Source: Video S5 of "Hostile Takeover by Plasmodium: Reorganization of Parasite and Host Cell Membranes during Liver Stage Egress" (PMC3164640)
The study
The authors infect cultured human HepG2 liver cells with Plasmodium berghei, label parasite and host cell membranes with fluorescent markers, and film living cells late in the liver stage. They ask which membrane (parasite, parasitophorous vacuole or host cell) surrounds the merozoite-filled merosomes.

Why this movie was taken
It follows a host protein native to the hepatocyte surface, to complement work with an artificial membrane marker. HepG2 cells were transfected with human insulin receptor fused to GFP (IR-GFP), a plasma membrane protein, and infected with P. berghei-mCherry, which carries mCherry in the parasite cytoplasm. One greyscale panel shows the green channel: the weaker signal is IR-GFP; the very bright signal is the parasite, whose mCherry also appears here because of the high laser intensity needed for the weak GFP. Live confocal line scanning began at 50 h post infection; the printed clock runs from 0.00 to 16.55 h over 58 frames (roughly 17 min apart). Scale bar 10 µm.

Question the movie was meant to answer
Where in the host cell is IR-GFP found as the infection proceeds, and does its distribution stay the same or change?

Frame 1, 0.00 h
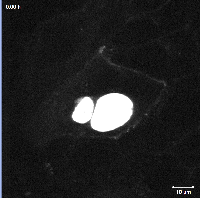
The infected hepatocyte carries insulin receptor at its surface and in part of its interior. IR-GFP traces a thin, angular outline around a cell roughly 65 by 40 µm, strongest along one border and at the corners, where membrane probably folds or meets a neighbour. A diffuse haze also fills the host cytoplasm on the smaller parasite's side, well above the surrounding level. It is too one-sided for parasite glare, so it is probably receptor in the ER and Golgi, or sloping membrane out of focus. The dark zone between the larger parasite and the brightest border may be the host nucleus.

The insulin receptor is a transmembrane protein made in the ER, processed in the Golgi and delivered to the plasma membrane, where endocytosis and recycling balance its supply. Its surface position therefore depends on a living host cell. Inside, *P. berghei* grows as a multinucleate schizont within a parasitophorous vacuole. In other work, the schizont divides into thousands of merozoites, the vacuole membrane breaks down, and the host cell's cytoskeleton collapses as it detaches and buds merosomes (PMC5995216). If host plasma membrane wraps those merosomes, a native surface protein should mark them, unless the protein is lost first.

At 50 h post infection, two smooth, compact parasite bodies, about 19 and 11 µm across, lie pressed together: probably two schizonts, though lobes of one are possible. Their sharp edges suggest that the vacuoles are still intact. Saturation hides any merozoites and could mask IR-GFP at the vacuole membrane. The faint patch beside the smaller body could be receptor in the secretory pathway or out-of-focus parasite.

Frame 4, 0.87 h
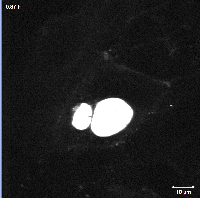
The hepatocyte still holds insulin receptor at its surface, but the outline is weaker. The IR-GFP border farthest from the parasites remains a continuous, dimmer line, at about three quarters of its starting contrast. The borders nearest the larger parasite fade to faint, beaded lines that can still be followed. The diffuse cytoplasmic haze beside the smaller parasite also weakens slightly. Surface and interior dim together, which argues against receptor moving inward; bleaching, a small focus change or reduced supply could each do this. The single bright dot that appears just outside the border could be shed membrane or debris.

The parasites keep their size and smooth edges, so neither has visibly released its contents. A narrow cleft in the smaller one, facing its neighbour, persists and becomes clearer. It may be the parasite plasma membrane folding inward, as happens in other work when schizonts partition before merozoites form, at around 54 h post infection (PMC5575152), but saturation prevents staging.

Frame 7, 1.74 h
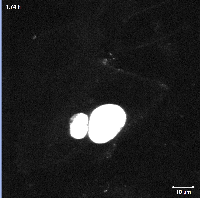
The hepatocyte still carries insulin receptor at its surface, although the supply there looks thinner. The IR-GFP border farthest from the parasites can be followed corner to corner but is slightly fainter, and one corner has resolved into a small cluster of dots that persists. These dots could be endosomes or folded, fragmenting membrane. The cytoplasmic haze beside the smaller parasite falls by about a quarter, so no internal pool is gaining what the surface loses; bleaching or waning receptor synthesis could dim both. The isolated dot outside the border was gone within one frame, so it says little about receptor loss.

Both parasites shift together by about 4 µm, more than the far border does, so they are probably being repositioned as the host cell changes shape. The larger one loses its bulging shoulder late in the interval, which could be rounding or a different optical section. The smaller one's cleft dwindles to shallow notches, weakening the infolding idea. Its faint patch moves with it and now lies within its contour, so I favour dimmer parasite material over host secretory pathway. Neither parasite visibly releases its contents.

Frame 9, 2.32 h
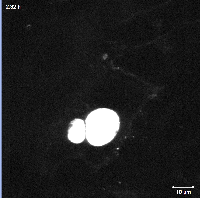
The infected hepatocyte is pulling in one side while keeping detectable insulin receptor at its surface. The outer corner of the far border moves inward by about 7 µm, whereas the other end barely shifts, so this is local reshaping rather than whole-cell drift. Weakening adhesion or actomyosin tension could cause it; a neighbour pushing is also possible.

A faint IR-GFP line now runs from that corner back toward the parasites, so part of the border that seemed lost was probably out of focus or too dim. Puncta also appear along this side, close to the larger parasite. They could be folded membrane, retraction remnants or endosomes, but the cytoplasm gains no diffuse pool. At the opposite corner, the two small dots have gone, correcting my description of a persistent cluster; the remaining patch is now separate from the border, perhaps left behind.

Both parasites move another 3 µm together. The larger one rounds slightly, without visible rupture.

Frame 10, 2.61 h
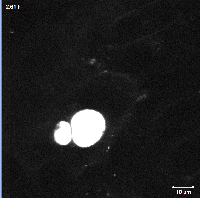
The infected hepatocyte keeps its insulin receptor in a thin surface line, and most of this interval's movement is shared rather than its own. The parasites, the far IR-GFP border, a neighbouring cell's faint outline and even an isolated distant dot all shift the same way, mostly by 5-7 µm, so stage drift or movement of the whole cell layer explains it best. Some of the parasite repositioning I earlier attributed to host reshaping may have been drift too.

Relative to that shift, the far border bows slightly outward from a nearly straight line and dims further. Cortical tension may be rounding a loosening edge, but a focus change could look the same. The cytoplasm still gains no diffuse receptor pool. The patch I suggested was left behind keeps its distance from the border.

The smaller parasite's dim flank, away from its neighbour, becomes a clearer notch, perhaps lobing or a new optical section. Both parasites remain compact, without visible release.

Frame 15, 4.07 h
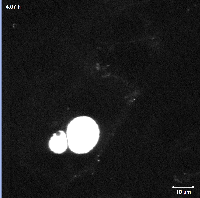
The infected hepatocyte is still reshaping and still keeps its remaining insulin receptor at the surface. Shared drift cannot explain this interval: the parasites move about 4 µm away from the far border and the outer corner comes inward by about 4 µm, while a distant dot moves the opposite way. Cortical tension or pressure from neighbours could drive this.

IR-GFP now marks the edge mostly as a faint, beaded line, and the outer corner has gone from a short strand to a broader patch, probably membrane folding as the corner retracts. The puncta travel with the edge rather than inward, which favours folds or retraction remnants over endocytosis. The cytoplasmic haze beside the smaller parasite has sunk to about a third of its level at 0.00 h, so the interior is losing receptor signal as well, by bleaching or reduced synthesis. The separate patch closes on the border, weakening my suggestion that it was left behind.

The larger parasite loses its last angularity. The smaller one's open notch becomes a dim, round pocket about 2 µm wide behind a thin rim, possibly an infolding or vacuole, or rotation into a new section. Neither releases its contents.

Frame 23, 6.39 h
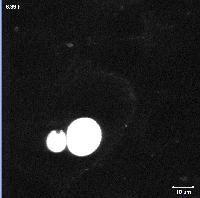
The hepatocyte rounds up between its attachment points and still keeps its detectable insulin receptor at the surface. The border holds its sharp outer corner until about 6.10 h. Within the next 17 minutes, the corner patch disappears and IR-GFP instead follows a smooth, faint arc, bowed outward beside the larger parasite. Such an abrupt change suggests that adhesion at the corner gave way and cortical tension pulled the edge round, although a focus shift could contribute.

The patch at the opposite end separates after about 5.5 h and ends well beyond the arc. This revives the idea that it is residual or neighbouring membrane. A bright dot appears to travel some 20 µm along the host edge, if it is one dot, without entering the cytoplasm. The border line itself is about as bright as at 4.07 h and the cytoplasmic haze stays low, so the early receptor dimming has largely levelled off; what disappears is the folded corner signal.

The larger parasite widens slightly, by growth or a different section. The smaller one's pocket persists and reopens as a notch, favouring a stable infolding. Neither ruptures.

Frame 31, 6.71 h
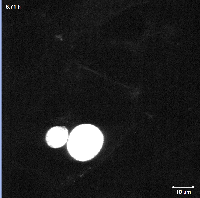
By the printed clock, which I read as 8.71 h, the hepatocyte has gone back from a rounded edge to an angular one, with its detectable insulin receptor still at the surface. The IR-GFP arc flattens gradually, and by about 7.8 h a nearly straight line runs into a new corner patch. My idea that the corner had lost adhesion for good was wrong: the edge probably re-anchored or is held taut against a neighbour, which a dying, detaching cell would not be expected to do. Remodelling like this needs a working cortex. The border near the larger parasite still shows as faint puncta.

The two parasites pivot together by roughly 20° while staying in contact, and the smaller one's notch turns the same way as it shrinks to small dim specks. Rotation into a new section explains this best, though the infolding could be closing. A faint haze beside the smaller parasite could be internal receptor or out-of-focus parasite signal. Neither parasite ruptures.

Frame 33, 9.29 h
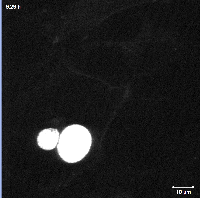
The infected hepatocyte pulls in the flank beside its larger parasite over about 35 minutes and still keeps its detectable insulin receptor at the surface. The outer corner of the far border and both parasites move about 4-5 µm the same way and keep their spacing, so that part is the cell shifting as a whole or stage drift. A distant dot moves only about half as far, so drift is probably not all of it.

The flank itself comes some 6 µm closer to the larger parasite. By 9.29 h a continuous IR-GFP line runs from the corner to within about 5 µm of it, nearly straight, as a taut edge would be. Local cortical contraction or a neighbour pushing could do this; a change of focal level could add to it. The faint, patchy border I described on this side was therefore at least partly an out-of-focus or sloping membrane, not receptor loss. The puncta on the opposite side fade.

The larger parasite becomes slightly oval, perhaps squeezed or seen in a new section. The smaller one's specks persist. The haze beside it travels with the parasites, so it probably lies inside the host, as secretory-pathway receptor or out-of-focus parasite. Neither parasite ruptures.

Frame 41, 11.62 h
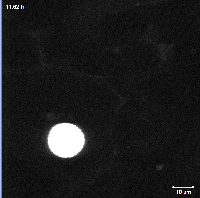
The two parasite bodies become one compact, round mass, while the hepatocyte keeps a faint IR-GFP outline well clear of it. The cleft between them disappears within 17 minutes, leaving a waisted shape at 9.58 h that rounds up over about two hours. Neighbouring vacuoles may have fused, or lobes of one schizont may have drawn together. In other work, the schizont's plasma membrane folds in until the cytoplasm is cut into individual merozoites (PMC5575152), so lobes dividing into merozoites could pack into one rounded vacuole. The final body is only about 17 µm across, with nearly 30% less total section area than before, so one body sliding over the other out of plane is also possible; saturation hides any internal membrane.

The sharp outer contour argues against merozoites dispersing through the host cytoplasm, so vacuole breakdown is not shown. The far border and its corner remain traceable and are only slightly dimmer than at 9.29 h, and no IR-GFP rim gathers around the parasite. The nearby haze outlasts the smaller body's separate outline, making host secretory-pathway receptor somewhat more plausible, though still unproven.

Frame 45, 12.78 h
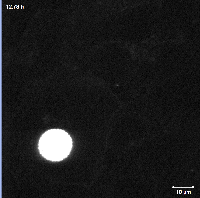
The hepatocyte still has insulin receptor around much of its surface while its parasite stays one compact, round body. At 12.20 h, faint IR-GFP can be followed from the far border round the outer corner, down the adjoining side and, in broken stretches, along the border beyond the parasite. It fades again within 35 minutes, so some of the receptor loss I considered earlier was probably membrane out of focus; bleaching may still explain the overall dimness.

After 12.20 h the parasite shifts about 5 µm and the adjoining host side follows by about 4 µm, but the corner barely moves. This again points to local host contraction or pushing by neighbours rather than stage drift alone.

The parasite's section narrows from about 17 to 16 µm, which could be slight compaction or a different focal plane. Its edge stays sharp, without visible release, and no IR-GFP rim gathers around it. The adjacent haze moves roughly with it but weakens, giving no sign of a growing internal receptor pool.

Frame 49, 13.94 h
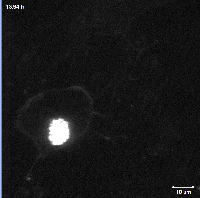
The hepatocyte abruptly begins to round up and contract as its parasite loses its smooth boundary, with IR-GFP still at the host surface. Until 13.36 h the parasite stays round, shrinking only to about 15 µm. Within 17 minutes it becomes angular and grainy-edged, and by 13.94 h it measures about 10 by 12 µm. This fits vacuole membrane breakdown exposing packed merozoites, which in other work is followed by collapse of the host cytoskeleton, detachment and a controlled host cell death (PMC5995216). Saturation hides both membranes, and the smaller section may partly reflect the cell lifting. The merozoites, if formed, have not visibly dispersed.

Around it, IR-GFP now traces a lobed, nearly closed outline that narrows from roughly 44 to 35 µm. Thin strands trail outward, one ending in a dot, probably retraction fibres left as adhesions give way. The clearer outline, probably membrane standing steeper in the section, weakens my earlier receptor-loss idea: much receptor was simply hard to see. By 13.94 h a slight haze fills the host interior, stronger inside the outline than at the same distance from the parasite outside it. It could be receptor entering the cytoplasm, parasite fluorophore leaking out, or membrane above and below the section. No receptor rim forms around the parasite, and the old haze disappears with the transition.

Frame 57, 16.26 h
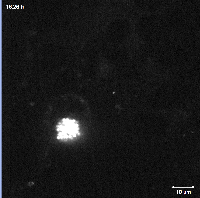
The dying-looking hepatocyte keeps shrinking around a mass of separate parasites while it loses IR-GFP from its surface. Its outline narrows fairly steadily from about 35 to 20 µm, mostly because the side nearer the long trailing strand pulls in; the opposite side barely moves and keeps a retraction fibre until about 14.5 h. The long strand fades by 14.23 h and its end dot stays behind, as expected on the substrate.

The parasite body now breaks up at its edge into round grains about 1 µm across, clearest from 14.81 h and probably individual merozoites, strengthening the case for vacuole breakdown. They remain a cluster about 11 µm across, without budding or scattering, perhaps held by remaining membrane or gelled contents.

IR-GFP gathers in brighter patches, the strongest lasting to about 15.4 h, while the total outline signal starts to fall after 14.8 h and more than halves by 16.26 h. Neighbouring cells' outlines do not fade as much, and contraction should concentrate retained receptor, so this is probably real loss, though focus may add to it. On the retracting side the line gives way by 15.39 h to a blurred haze, with faint dots beside the merozoites from 15.68 h. They may be receptor moving inside: in the same study another host membrane protein leaves the surface and ends as spots in the cytoplasm. Crumpled or shed membrane would look similar.

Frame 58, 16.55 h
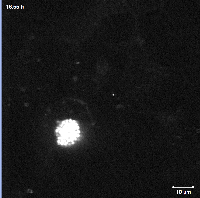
The hepatocyte seems to have paused its contraction, and a trace of insulin receptor remains at its surface. The faint IR-GFP arc still spans about 20 µm and looks crisper, reaching down one side toward a small spot beside the parasites. Some of the latest dimming was therefore probably focus, but the arc stays far weaker than the outline at 13.94 h, so receptor loss remains likely.

On the other side, where the outline has gone, IR-GFP shows as a few small dots between the arc and the parasites, sharper now and present for the past half hour or more. They could be receptor gathered in internal vesicles or fragments of the lost membrane; similar dots outside the cell look like shed material, so their place is uncertain.

The merozoite-like grains stay together, with the cluster's section lengthening from about 11 to nearly 13 µm and one grain protruding. The packing may be loosening, or the section may cross a wider level; no grains scatter and no merosome buds.

Across the movie, IR-GFP marks the surface, with an early cytoplasmic haze that fades in the first four hours, and after the parasite's boundary is lost the surface signal first stands out and then breaks down to a weak arc with dots. That fits loss of the protein from the dying cell's membrane, by shedding, degradation or internalization, which this movie does not separate.

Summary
A living hepatocyte supplies insulin receptor to its plasma membrane while *P. berghei* grows in a vacuole inside it. At 0.00 h IR-GFP marks the host outline and, as a diffuse haze, the cytoplasm beside the smaller parasite; both dim over the first four hours. To about 13.4 h the host keeps a thin surface outline and its edge stays mobile: it rounds at about 6.4 h and is angular again by 8.71 h (labelled 6.71), so its cortex still works. Two smooth parasite bodies become one between 9.29 and 9.58 h, by fusion, lobes drawing together or one sliding out of plane. The remaining body's section narrows from about 17 to 15 µm by 13.36 h.

Between 13.36 and 13.94 h the parasite loses its smooth boundary and the host begins to contract. This probably reflects vacuole breakdown followed by cytoskeletal collapse and host death, as known from other work (PMC5995216), but neither the vacuole membrane nor death is labelled. The host outline shrinks from about 44 to 20 µm by 16.26 h. Merozoite-like grains, clearest from 14.81 h, stay clustered at 16.55 h. No merosome buds.

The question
Partly answered. IR-GFP lies mainly at the hepatocyte surface from the outset (0.00 h), through parasite growth (2.32, 8.71 h), to the start of contraction (13.94 h). An early cytoplasmic haze falls to about a third by 4.07 h, probably less receptor in the secretory pathway or bleaching. The outline is nearly lost at 12.78 h and returns clearly at 13.94 h, so focus and membrane angle caused part of the earlier dimming. After the parasite's boundary is lost, the distribution does change: the outline signal more than halves between 14.81 and 16.26 h although the cell shrinks and neighbouring outlines fade less. On the retracting side the line becomes haze and faint dots (15.39-16.55 h), leaving a weak arc opposite. This fits loss of the protein from the host membrane, like the artificial marker in the companion movie, which ends as spots in the cytoplasm. Whether the dots here are inside the cell or are membrane fragments cannot be settled. I saw no vacuole rim, but parasite glare hides the nearest membrane. With no merosome formed, its membrane composition cannot be judged.

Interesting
1. Two parasite bodies become one within about 17 minutes (9.29-9.58 h), with a final section nearly 30% smaller than the two together. Vacuoles may have fused, lobes of one schizont may have divided into merozoites that fill one vacuole, or one body slid out of plane. Confidence is low. Z-stacks of cells co-infected with two differently coloured parasites, plus vacuole and parasite membrane markers, would decide.

2. Host contraction begins within the same half hour as the parasite's boundary loss, and is strongly one-sided afterwards; IR-GFP falls only about an hour later. Released parasite factors may trigger cortical contraction or adhesion loss, or host death may drive all three. The timing is fairly secure, the cause is not. Vacuole, actin and calcium reporters, with surface-labelled receptor to tell shedding from internalization, could establish the order.

3. The merozoite-like grains stay packed for at least 1.7 h after becoming distinct. Residual membrane or gelled host contents may hold them, or egress may have stalled: parasites with impaired vacuole rupture also leave clustered merozoites in detached cells (PMC4364735). Clustering is clear, its cause speculative. Unsaturated imaging with vacuole and host membrane markers could test this.

